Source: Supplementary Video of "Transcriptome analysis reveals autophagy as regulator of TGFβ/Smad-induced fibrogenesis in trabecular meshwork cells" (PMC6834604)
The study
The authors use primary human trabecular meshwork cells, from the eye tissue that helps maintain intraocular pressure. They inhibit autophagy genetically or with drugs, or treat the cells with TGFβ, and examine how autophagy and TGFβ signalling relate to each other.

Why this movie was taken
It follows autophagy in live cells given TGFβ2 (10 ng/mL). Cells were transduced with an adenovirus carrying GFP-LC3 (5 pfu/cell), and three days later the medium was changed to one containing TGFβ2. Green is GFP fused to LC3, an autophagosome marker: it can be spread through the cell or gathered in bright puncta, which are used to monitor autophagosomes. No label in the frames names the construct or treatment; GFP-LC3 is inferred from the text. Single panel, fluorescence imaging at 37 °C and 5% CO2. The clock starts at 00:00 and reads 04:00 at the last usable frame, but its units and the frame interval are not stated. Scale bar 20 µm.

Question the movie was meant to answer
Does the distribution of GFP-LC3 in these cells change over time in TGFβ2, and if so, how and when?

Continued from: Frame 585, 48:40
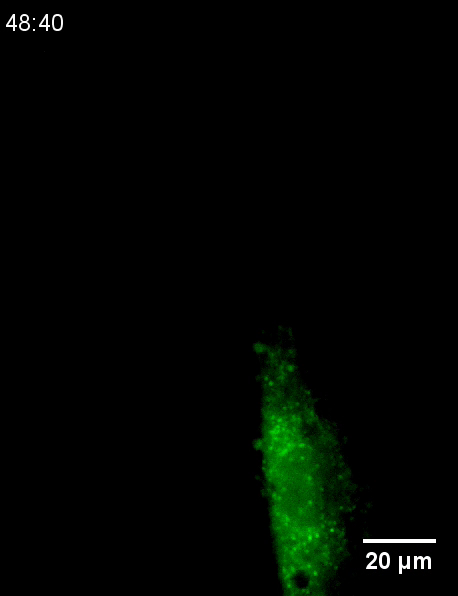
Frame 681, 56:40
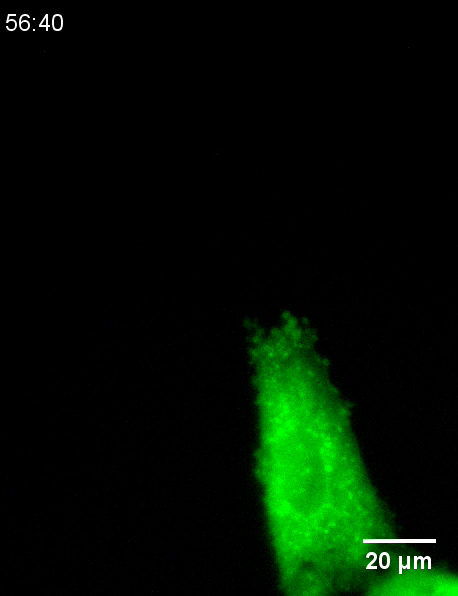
The cell holds its rear in place and keeps blebbing, while its diffuse GFP-LC3 brightens and its puncta become harder to resolve. The rear looks much broader by 50:00, but mainly because brighter signal reveals thin cytoplasm again. From 48:30 the rear's middle gains only about 3 µm and the level just tailward of the nucleus stays near 24 µm, so spreading is slight. A thin tail strand is visible again at 49:20 and disappears by 52:00, probably as the last rear adhesions release. Small buds persist throughout, clustering at the tail end, so cortical blebbing is lasting. The nucleus remains intact and barely moves.

GFP-LC3 puncta form bright groups tailward of the nucleus at 50:00, scatter through the rear by 54:00, and line the nucleus's flank side by 56:40. Diffuse signal rises by about half while cell area is nearly steady and puncta grow no brighter, so a simple exposure change is unlikely. Thickening or more soluble LC3 could explain it, and the haze lowers punctum contrast, so clearance is not established.

The large vacuole becomes smaller and less distinct, perhaps covered by cytoplasm. The neighbour comes clearly back into view by 51:20 and reaches the flank by 56:40, though contact or overlap is unresolved.

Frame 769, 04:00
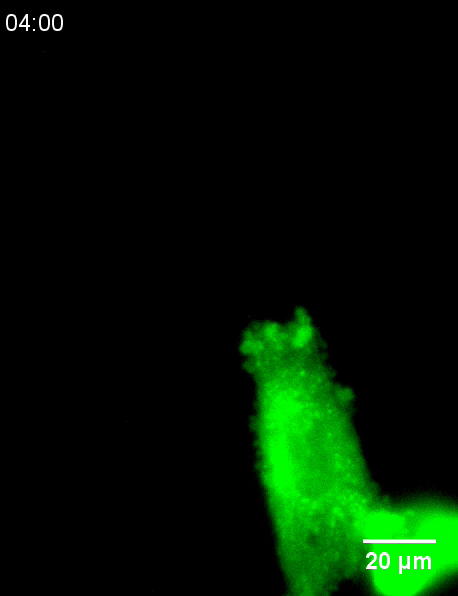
The cell holds its place and keeps blebbing while its neighbour moves in to meet its flank. The clock rolls over at 60, so 04:00 follows 59:00. Its units are unstated, but the nucleus's early 20 µm advance in 02:10 would be about 9 µm per minute on a minutes clock and 9 µm per hour on an hours clock; only the latter is likely for such a cell. The neighbour's much brighter, rounded body throws a lobe about 20 µm across against the flank between 03:30 and 03:40, probably a large bleb or ruffle, which reshapes by 04:00. Glare leaves adhesion or overlap unresolved. Buds come and go along both margins, and those at the tail end swell and brighten in bursts, at 01:10 and from 03:00, probably from persistent cortical pressure. The intact nucleus still argues against late apoptosis.

Diffuse GFP-LC3 becomes densest beside the nucleus, opposite the flank, from 00:20, probably where cytoplasm thickens, and this hides puncta there. Puncta remain distinct on the flank and neighbour-facing sides at 04:00, so autophagosomes persist without an established late gain or loss. Overall, GFP-LC3 shifts from mostly diffuse to increasingly punctate from about 08:30 and abundant by 21:40, then stays so; causation by TGFβ2 and altered flux remain untested here.

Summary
Trabecular meshwork cells recycle their contents by autophagy. Soluble LC3 is lipidated onto forming autophagosomes, so GFP-LC3 gathers into puncta, and their number reflects formation minus lysosomal clearance. At 00:00 the followed cell holds mostly diffuse GFP-LC3 with a few perinuclear puncta, and through 07:30 puncta come and go without accumulating. From about 08:30 they gather beside the nucleus, forming a cluster by 10:40, and by 21:40 they fill both sides of the nucleus and the tail process. The load then persists while vesicles regroup, probably along microtubules.

Meanwhile the cell starts contracting at about 04:50, becomes a spindle by 13:40 and separates from its neighbour between about 16:00 and 21:40. From about 25:30 its nucleus advances toward the neighbour in bouts, and the tail is drawn in, quickly at 46:20-47:20, probably by actomyosin tension. Blebs become numerous from about 45:20, diffuse signal nearly doubles between 44:40 and 56:40, and the neighbour reaches the flank late, throwing a large lobe against it at 03:40 after the clock rolls over. The nucleus remains intact.

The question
The movie answers this partly. In this cell GFP-LC3 does change, from mostly diffuse (00:00) to increasingly punctate from about 08:30, clustered by 10:40 and abundant by 21:40. The combined brightness of resolved puncta roughly doubles between 08:00 and 10:00 and about doubles again by 21:40. Part of the second rise is a focus change: the whole cell sharpens in one step at 15:50, so many puncta were probably present before. A further rise in focus, about 1.6-fold from 16:20 to 21:40, supports real accumulation. Puncta remain at 26:20, 46:00 and 04:00 beside a substantial diffuse pool, but later net gains or losses are not established, because bright haze, background and focus vary. Without an untreated cell, the change cannot be assigned to TGFβ2 rather than to GFP-LC3 overexpression or imaging stress; in another study TGFβ2 lowered LC3-II in these cells (PMC11591778). Without a lysosomal block, more formation cannot be separated from slower clearance. One cell limits generality, and the clock units are unstated, though the migration speed fits hours.

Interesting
First, contraction precedes the lasting rise in puncta: spread area falls by about 30% by 06:00, puncta increase from about 08:30, and narrowing continues to 10:00. Cytoskeletal tension may promote autophagy, or TGFβ2 may drive both separately. The order is fairly clear, but a causal link is speculative. Blocking ROCK or myosin II with and without TGFβ2, while counting puncta per cell volume in 3D, would test it.

Second, dark compartments that exclude GFP-LC3 move, cluster and change size, appearing at both ends of the cell and sometimes beside puncta (26:20, 46:00), but never show a resolved LC3 ring. They could be macropinosomes, swollen endolysosomes or lipid droplets. Their movement is well supported, their identity is not. Dextran uptake, LAMP1 and a lipid dye would identify them.

Third, blebbing becomes widespread at about 45:20 and persists to 04:00 around an intact nucleus. It could reflect high cortical contractility, phototoxicity or early apoptosis. Blebbing is clear, its cause is not. Untreated and low-light controls, ROCK inhibition, caspase inhibition and annexin V with a caspase-3 reporter would help separate these, since caspase-cleaved ROCK1 also drives apoptotic blebbing.

